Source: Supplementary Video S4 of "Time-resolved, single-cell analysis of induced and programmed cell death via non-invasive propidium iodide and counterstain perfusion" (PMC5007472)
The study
The authors grow bacteria and yeast in a microfluidic chamber, perfuse dyes continuously at low, non-toxic doses, and follow single cells by time-lapse microscopy to see whether, when and how they die.

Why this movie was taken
It is part of the work on baker's yeast (Saccharomyces cerevisiae) pre-cultured for 48 h under famine (long culture in YPD, or 0.9% NaCl; which one is not stated here), then given fresh YPD. Two cells are shown, one per row: upper, a cell the authors class as aged; lower, a comparison cell. Row labels are the authors' own classification. Left column: phase contrast with fluorescence overlaid; middle: CALg; right: PI. CALg (green) is calcein released from CgAM by esterases inside the cell; live cells can pump it out, so its amount and location report enzyme and pump activity. PI (red) stains DNA and enters only cells with a leaky membrane. Yeast were imaged about every 30 min. Each row has its own clock, in hours: upper 0.1 to 13.8, lower 0.0 to 7.2. Scale bars 5 µm.

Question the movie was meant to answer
When and where do the two dyes appear in each cell, and do the two cells differ in this or in shape?

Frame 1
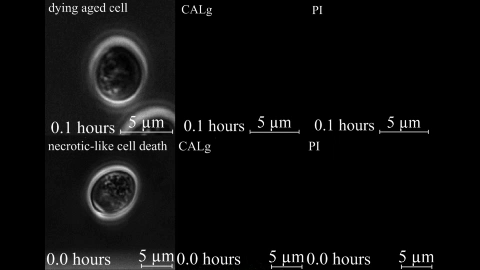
Each row follows one budding yeast cell leaving 48 h of famine for fresh YPD. A stiff wall holds the cell's shape against turgor. Beneath it, the plasma membrane keeps out charged molecules such as PI and maintains the ion gradients that nutrient uptake depends on. Inside lie the nucleus, the vacuole and a crowded cytoplasm. CgAM should slip through the membrane and be cut by esterases to fluorescent calcein, which energised cells can export or move into the vacuole. CALg therefore reports a balance between enzyme and pump activity, while PI reports loss of the membrane barrier. The experiment asks whether refeeding restores growth or exposes damage, and in what order these functions fail.

At the start, both cells keep PI out, so their membranes are probably still intact despite the authors' death labels, which describe what comes later. Neither shows CALg, which could mean brief dye exposure, weak esterase activity or effective export; one frame cannot separate these. Both are smooth, unbudded ovals with granular interiors, consistent with starved, non-dividing cells, though phase contrast does not identify the granules. By their separate scale bars, the aged cell is roughly 5 µm across and the comparison cell nearer 7 µm, so size alone does not mark the aged cell.

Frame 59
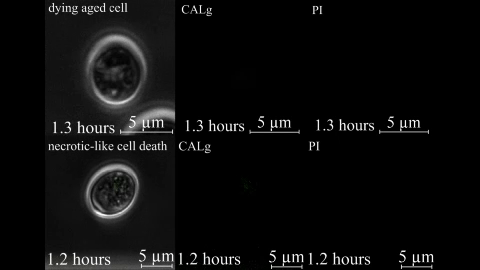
The comparison cell begins to hold detectable calcein by 1.2 hours, so its esterases must be working and its dye release is now outpacing export and dilution. CALg is very faint and speckled, and it lies within the granular part of the cell instead of filling the cytoplasm. This probably means calcein is being collected in small compartments such as vacuole fragments, although a signal this close to the detection limit could look speckled anyway. The aged cell still shows no clear CALg, which fits either weaker hydrolysis or better export.

Both membranes still exclude PI, so calcein appears in the comparison cell before any detectable loss of the barrier. The granules in both cells shift from one time point to the next, and in the aged cell pale material gathers near the centre. Their contents therefore seem mobile, though focus changes may contribute. In other work, refeeding loosens the stiff cytoplasm of starved yeast. Neither cell has budded or clearly grown, so refeeding has not visibly restarted division.

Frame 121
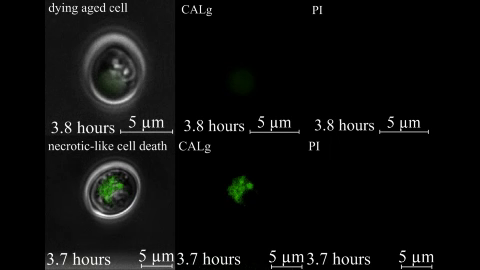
Both cells now trap calcein behind membranes that still exclude PI, but they store it differently. In the comparison cell, CALg strengthens by 1.7 hours, pauses, then jumps between 2.2 and 2.7 hours before levelling off. Dye release must have outrun export; rising esterase activity, failing pumps or faster CgAM entry could each explain the jump. The calcein stays in a mottled, lobed mass that changes outline and leaves much of the cell dark. This supports the earlier idea of real compartments, perhaps clustered vacuole fragments, over detection noise. The cell also seems to swell, its outline enclosing about a tenth more area at 3.7 than at 2.7 hours. Water uptake or renewed growth could do this, though a focus change can widen the halo.

The aged cell accumulates CALg later and more weakly, becoming discernible around 2.3 hours, then roughly tripling in brightness as it fills a smooth disc about 2.5 µm wide by 3.8 hours. The disc matches a rounded body in phase contrast, probably one enlarged or fused vacuole, with bright granules crowded to its other side. Thus its esterases work too, though display scaling may affect the brightness comparison. Its outline stays the same size. Neither cell has budded.

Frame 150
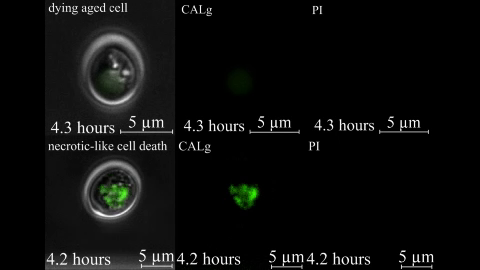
The comparison cell rearranges its calcein-holding compartments within one half-hour step while its membrane still keeps PI out. The CALg mass shifts across the cell into the region that held an unstained, rounded body at 3.7 hours, and dark granular cytoplasm now occupies the opposite side. The cell keeps its tilt and oval shape, so the contents probably moved inside it, although a roll about its long axis could look similar. Its outline widens a little more, to about 15% more area than at 2.7 hours, so the apparent swelling continues. CALg also brightens, most strongly along one edge, so the earlier levelling off was only a pause. Continued trapping or packing of lobes into a thicker, better-focused layer could explain this; a burst vacuole should instead spread dye through the cytoplasm, which stays dark.

The aged cell keeps its calcein in the same smooth disc, which brightens by less than a tenth after gaining about a third in the step before, as its granules shift nearby. This stability supports a single vacuole-like compartment where dye gain only slightly exceeds loss, perhaps because hydrolysis is slow. Neither cell buds.

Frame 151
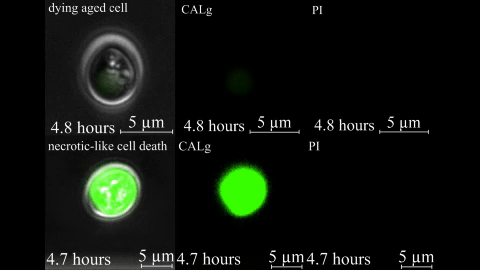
The comparison cell abruptly loses control of its calcein while its plasma membrane still keeps PI out. Within one half-hour step, CALg goes from a lobed mass to saturating signal across the whole cell body, including cytoplasm that was dark at 4.2 hours. Active esterases combined with collapsing export and vacuolar sequestration, probably from energy failure, would explain such a surge; a sudden rise in CgAM entry is an alternative. Vacuole rupture could also contribute: spreading alone would dilute the dye, but release from an acidic or self-quenched store could brighten it. Saturation hides whether any calcein-holding compartments survive.

The interior reorganises in the same step. The fine dark granules seen through 4.2 hours give way to a few coarse, phase-bright bodies, so the cytoplasm or its organelles have probably coalesced or changed density, although the strong overlay limits this reading. The outline also contracts by about 7% in area, ending the earlier swelling, perhaps from early water loss, though focus could do this. So transport and internal organisation seem to fail before the PI barrier.

The aged cell shows no such surge. Its faint CALg disc stays in place and barely brighter, while its granules rearrange slightly, so its dye balance nearly holds.

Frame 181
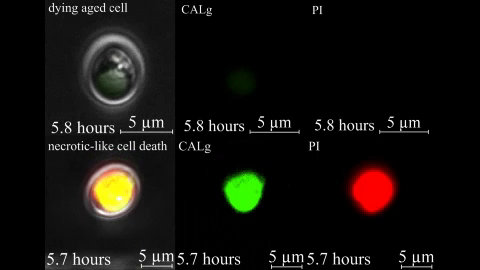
The comparison cell's plasma membrane now fails as a barrier, within about an hour of its calcein surge. CALg first brightens further, to a spreading glare at 5.2 hours, so trapping probably continued while PI was only a faint, patchy signal. This is probably early PI entry: it is strongest on one side of the cell, whereas CALg fills the cell, and already saturated CALg at 4.7 hours gave no PI signal; some spillover remains possible. By 5.7 hours PI saturates most of the cell body, while CALg dims and retreats to a smaller, notched mass. Calcein is probably leaking out through the same damaged membrane, although PI could also quench it. PI beyond a nucleus-sized spot may reflect RNA binding as well as DNA, or saturation glare. The outline contracts by roughly a tenth between 5.2 and 5.7 hours, back to its starting size, and the calcein-holding contents look drawn away from the wall, consistent with turgor loss. This order supports transport failure before barrier failure.

The aged cell still excludes PI. Its CALg disc brightens by about a quarter over the hour with almost no change in width, so calcein is slowly accumulating in the compartment. Its edge looks sharper, with granules pushed opposite, perhaps from a focus shift.

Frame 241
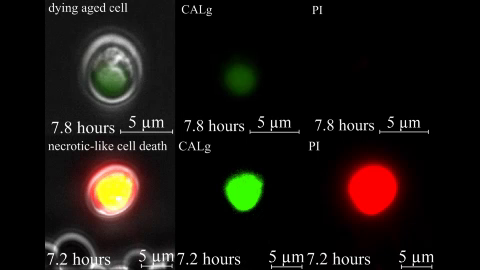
The comparison cell's membrane does not reseal: total PI climbs by about two-thirds between 5.7 and 7.2 hours and shows no plateau before the row ends, as expected if dye keeps entering and binding nucleic acids. Its saturated area now nearly fills the cell body, partly through glare. CALg shrinks only slightly and stays saturated about 1.5 hours after strong PI entry, so calcein loss is slower than the earlier drop suggested. Condensed contents may retain it, or saturation may hide continuing leakage. The outline contracts a little more, to about a tenth below its starting area, consistent with a cell that has lost turgor. Neighbours arriving beside it by 7.2 hours carry no visible dye overlay, so this failure is probably specific to this cell.

The aged cell's slow calcein gain, about a quarter more from 5.8 to 7.3 hours, speeds up abruptly: disc brightness more than doubles by 7.8 hours, still largely within the vacuole-like compartment. The authors read calcein build-up in aged vacuoles as loss of the vacuolar proton pump (V-ATPase). Failing export, faster hydrolysis or a less acidic lumen that brightens the dye could each contribute, and neither marker measures vacuolar pH. The granular cytoplasm looks paler and the disc edge softer, probably from a focus shift in this sample. A barely detectable PI trace is too weak to show barrier failure.

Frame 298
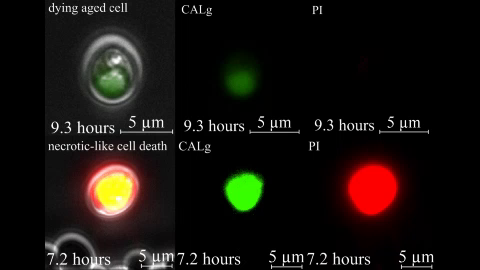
The aged cell packs more calcein into its vacuole-like disc, while the rest of the cell stays nearly free of it. CALg rises by about half by 8.3 hours, in a sharper, slightly smaller disc, and holds at 8.8 hours, so in one and a half hours from 7.3 hours its brightness has nearly quadrupled. This fits the authors' view that aged vacuoles fill with calcein once their proton pump fails, although slower export or faster hydrolysis would look the same. The membrane around the disc must still hold dye in.

At 9.3 hours the disc dims by about a quarter and a haze reaches the granular side of the cell. Loss from the disc with gain outside it could mean a leaking or failing vacuole. A focus shift is more likely, because the cytoplasm turns pale in the same way as at 7.8 hours, when a weaker haze also appeared and was gone by 8.3 hours. No whole-cell surge follows, unlike in the comparison cell.

Bright material gathers into a compact body opposite the disc, whose near edge also becomes bright and granular; phase contrast cannot identify either. The PI trace vanishes, then returns as a weak patch at 9.3 hours, in the same two samples that look defocused, so it is not evidence of barrier failure. The wall keeps its shape, and no bud appears.

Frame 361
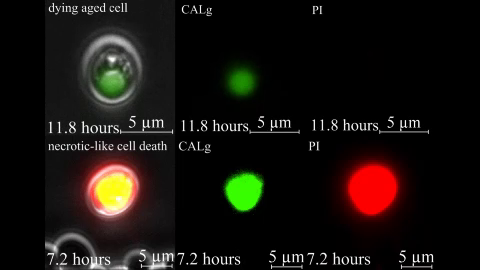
The aged cell keeps its calcein confined to the vacuole-like disc, so the membrane around this compartment still holds dye nearly 12 hours after refeeding. By 9.8 hours the haze over the granular side is gone and the disc is compact and brighter than before, so the spread at 9.3 hours was at most brief. The disc then dims by about a fifth to 11.3 hours as it widens slightly, and returns to its earlier brightness by 11.8 hours. The total signal varies less from 9.8 to 11.3 hours than the peak does, so focus probably explains much of the dip, and dye gain and loss seem close to balance after the earlier rapid filling. Holding dye does not show that the vacuole is healthy: a compartment that has lost its acidity could still retain calcein. In other yeast, vacuolar acidity supports survival during chronological ageing (PMC4006742).

PI stays close to undetectable from 9.8 hours, so the earlier trace did not lead to barrier failure. The bright body opposite the disc breaks into granules and partly regroups, so the cytoplasm probably remains fluid enough for its contents to move. Fresh medium has still produced no bud or growth, so the cell retains its membrane barriers without visibly resuming division. The comparison cell's record has ended, so its unchanged image adds nothing.

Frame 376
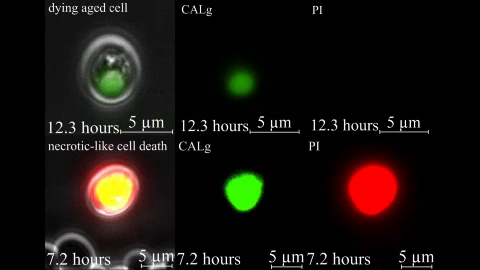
The aged cell keeps the same balance for another half-hour: calcein is still made and held in the vacuole-like disc, and the plasma membrane still shuts PI out. CALg stays confined at almost the same brightness, with no haze over the granular side, which supports the view that the 9.3-hour spread was not lasting vacuole failure. Steady CALg does not prove that enzymes and pumps are both running fast, since slow dye release matched by slow loss would look the same.

Inside the wall, the compact bright body opposite the disc dims and loses its sharp shape, and the disc's bright near edge fades. Granules probably drift or regroup, though a small focus change would do this too. The cell still has no bud or visible growth, so 12 hours of fresh medium have brought neither division nor the calcein surge that preceded PI entry in the comparison cell.

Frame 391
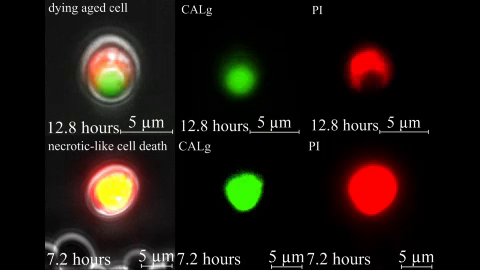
The aged cell's plasma membrane now fails as a PI barrier, within one half-hour step and without the whole-cell calcein surge seen in the comparison cell, although 30-minute sampling could miss a brief one. PI goes from nearly undetectable to a strong crescent filling the granular cytoplasm, wider than a nucleus, so it probably binds RNA as well as DNA.

The crescent curves around the calcein disc, which stays PI-poor. A vacuole holds little nucleic acid for PI to light up, so that gap alone does not prove exclusion. The disc's retained CALg is better evidence that the vacuolar membrane has outlasted the plasma membrane. CALg even brightens there by about 60% in the same step, suggesting that some esterase activity persists while CgAM entry rises or export fails; a less acidic lumen or less self-quenching are other possibilities. A faint CALg haze appears over the granular cytoplasm and hardly at all at the same distance outside the cell, so a little calcein is probably now held outside the disc too, though focus can produce a similar haze.

The cytoplasm looks paler and the disc's near edge sharper, and the cell outline shrinks by about 5% in area, consistent with solute loss and falling turgor, or a focus change.

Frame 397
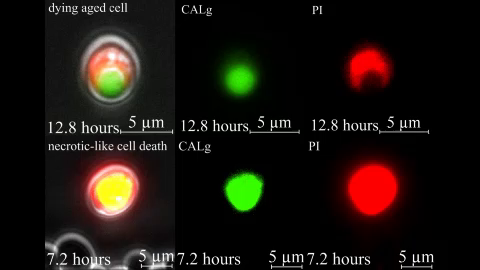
Neither cell shows a new biological step here, because both clocks stand still: this is the same 12.8-hour sample of the aged cell and the same final 7.2-hour image of the comparison cell. The slight softening of PI in the aged cell's cytoplasm therefore cannot be read as dye loss or membrane resealing.

The aged cell's state remains as described, with PI in the cytoplasm, calcein concentrated in the vacuole-like disc and the wall outline intact. Its plasma membrane has been seen to leak at only one sampled time, so the movie does not yet show whether PI entry is still rising or how long the vacuolar membrane can outlast it. Later loss of CALg from the disc would suggest that this inner barrier is failing too, whereas continued retention would support a compartment that survives plasma membrane failure.

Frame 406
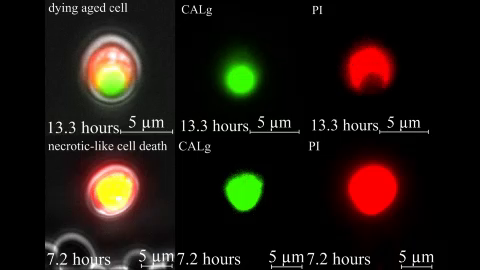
The aged cell's plasma membrane stays leaky, so PI keeps accumulating in the cytoplasm for at least a second half-hour sample and the 12.8-hour entry was not a brief lapse. The crescent becomes brighter and more even, with thicker arms around the vacuole-like disc and nearly half as much total signal again, as expected if more dye reaches RNA and DNA.

The inner compartment still holds its calcein: CALg brightens again in the disc, now to saturation. This supports a vacuolar membrane that outlasts the plasma membrane. Remaining esterases may still be releasing dye that the disc traps, or a rising vacuolar pH or less self-quenching may brighten dye already there. The haze over the granular cytoplasm also strengthens by about half or more, yet stays far weaker than the disc, so retention outside the compartment or a slow leak from it may be adding to the signal.

PI now overlaps the disc's near edge, and its signal over the disc about doubles, though it remains weaker than in the crescent. Stained cytoplasm above or below the disc, glare or CALg spillover could explain this, so it does not show vacuole breach. In the comparison cell, by contrast, CALg dimmed as PI became strong. The wall outline holds.

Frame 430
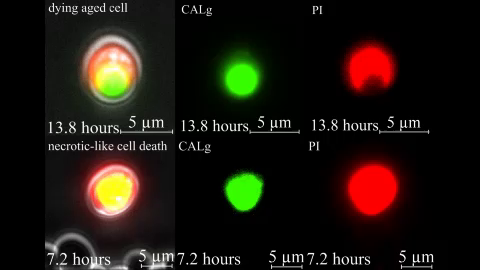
The aged cell's inner compartment still holds its calcein an hour after PI was first seen inside the cell, so its boundary has outlasted the plasma membrane up to the end of the record. The CALg disc becomes about a tenth wider and more fully saturated. Continued trapping of calcein released by remaining esterases is likely, though a rise in vacuolar pH could also brighten it, and saturation glare could explain the widening without swelling. The haze over the granular cytoplasm strengthens again, to about twice its 12.8-hour level, and is much brighter there than at the same distance outside the cell. So glare alone does not explain it, and some calcein is probably held in the cytoplasm or leaking slowly from the disc.

Total PI rises only slightly, suggesting that entry and binding are levelling off or that the display is saturated. Its gap over the disc narrows, perhaps through early vacuolar leakage, overlying stained cytoplasm or CALg spillover; the retained calcein argues against a wide breach.

Neither cell budded. The comparison cell's calcein flooded the whole cell before PI entered, whereas most of the aged cell's stayed in one compartment through PI entry, pointing to different orders of membrane and transport failure.

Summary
Yeast plasma membranes exclude PI, while esterases release calcein that cells can export or store internally. CALg therefore reports a balance of dye entry, hydrolysis, export and storage, and PI reports barrier loss.

At the start, both cells lacked visible dye. The comparison cell showed faint CALg by 1.2 hours, then stronger signal in lobed compartments, which shifted within the cell by 4.2 hours as its outline swelled. At 4.7 hours CALg surged across the cell and its granules gave way to coarse bright bodies. PI was faint at 5.2 hours, strong by 5.7 and still rising at 7.2, while CALg shrank to a smaller but still saturated mass.

The aged cell gathered CALg from about 2.3 hours in one smooth, probably vacuolar disc. The disc brightened slowly to 7.3 hours, then nearly fourfold by 8.3. A haze at 9.3 hours cleared by 9.8, probably a focus effect. Strong PI filled the cytoplasm at 12.8 hours, while the disc kept brightening until it saturated and a weaker CALg haze grew in the cytoplasm. Neither cell budded, so refeeding did not visibly restore division in either.

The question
The movie answers this clearly for these two cells, but only partly for the classes they represent. CALg preceded strong PI in both. In the comparison cell, CALg was lobed (4.2 hours), flooded the cell (4.7) and was joined by nearly cell-wide PI (5.7 to 7.2). In the aged cell, CALg stayed mainly in one disc (2.3 to 13.8 hours), and PI formed a cytoplasmic crescent around it (12.8), with a narrowing gap (13.8).

Both stayed unbudded ovals. The larger comparison cell widened by about 15% in area between 2.7 and 4.2 hours, then shrank to about a tenth below its starting size by 7.2 hours; focus may add to this. The aged cell kept its size until PI entered, then contracted slightly; its clearest mark is its large disc. One cell per class, 30-minute sampling, saturation and unequal record lengths limit generalisation.

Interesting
1. The aged cell's vacuole-like disc filled hours before PI entered and held calcein for at least an hour afterwards. The authors attribute such filling to lost vacuolar proton-pump (V-ATPase) activity. The vacuolar membrane may thus outlast both the vacuole's function and the plasma membrane. I am fairly confident about retention, less about the pump, because nothing here reports pH. A tagged vacuolar membrane protein and a vacuolar pH sensor would test both.

2. The comparison cell's calcein surged about an hour before strong PI, after an apparent swelling. Energy failure may stop export and storage before the barrier fails, though faster CgAM entry or vacuole rupture could also contribute. In the study's other yeast movies, dividing neighbours stay CALg-dark while dying cells brighten, which fits export failing in dying cells. The order is clear, the cause uncertain. An ATP sensor, pump mutants and imaging every few minutes would help.

3. The comparison cell kept saturated CALg about 1.5 hours after strong PI entry. Condensed contents or surviving compartments may hold calcein, or hydrolysis may continue. I have low confidence, because saturation hides loss. Stopping CgAM while continuing PI, with shorter exposures and spillover controls, would separate retention from new release.

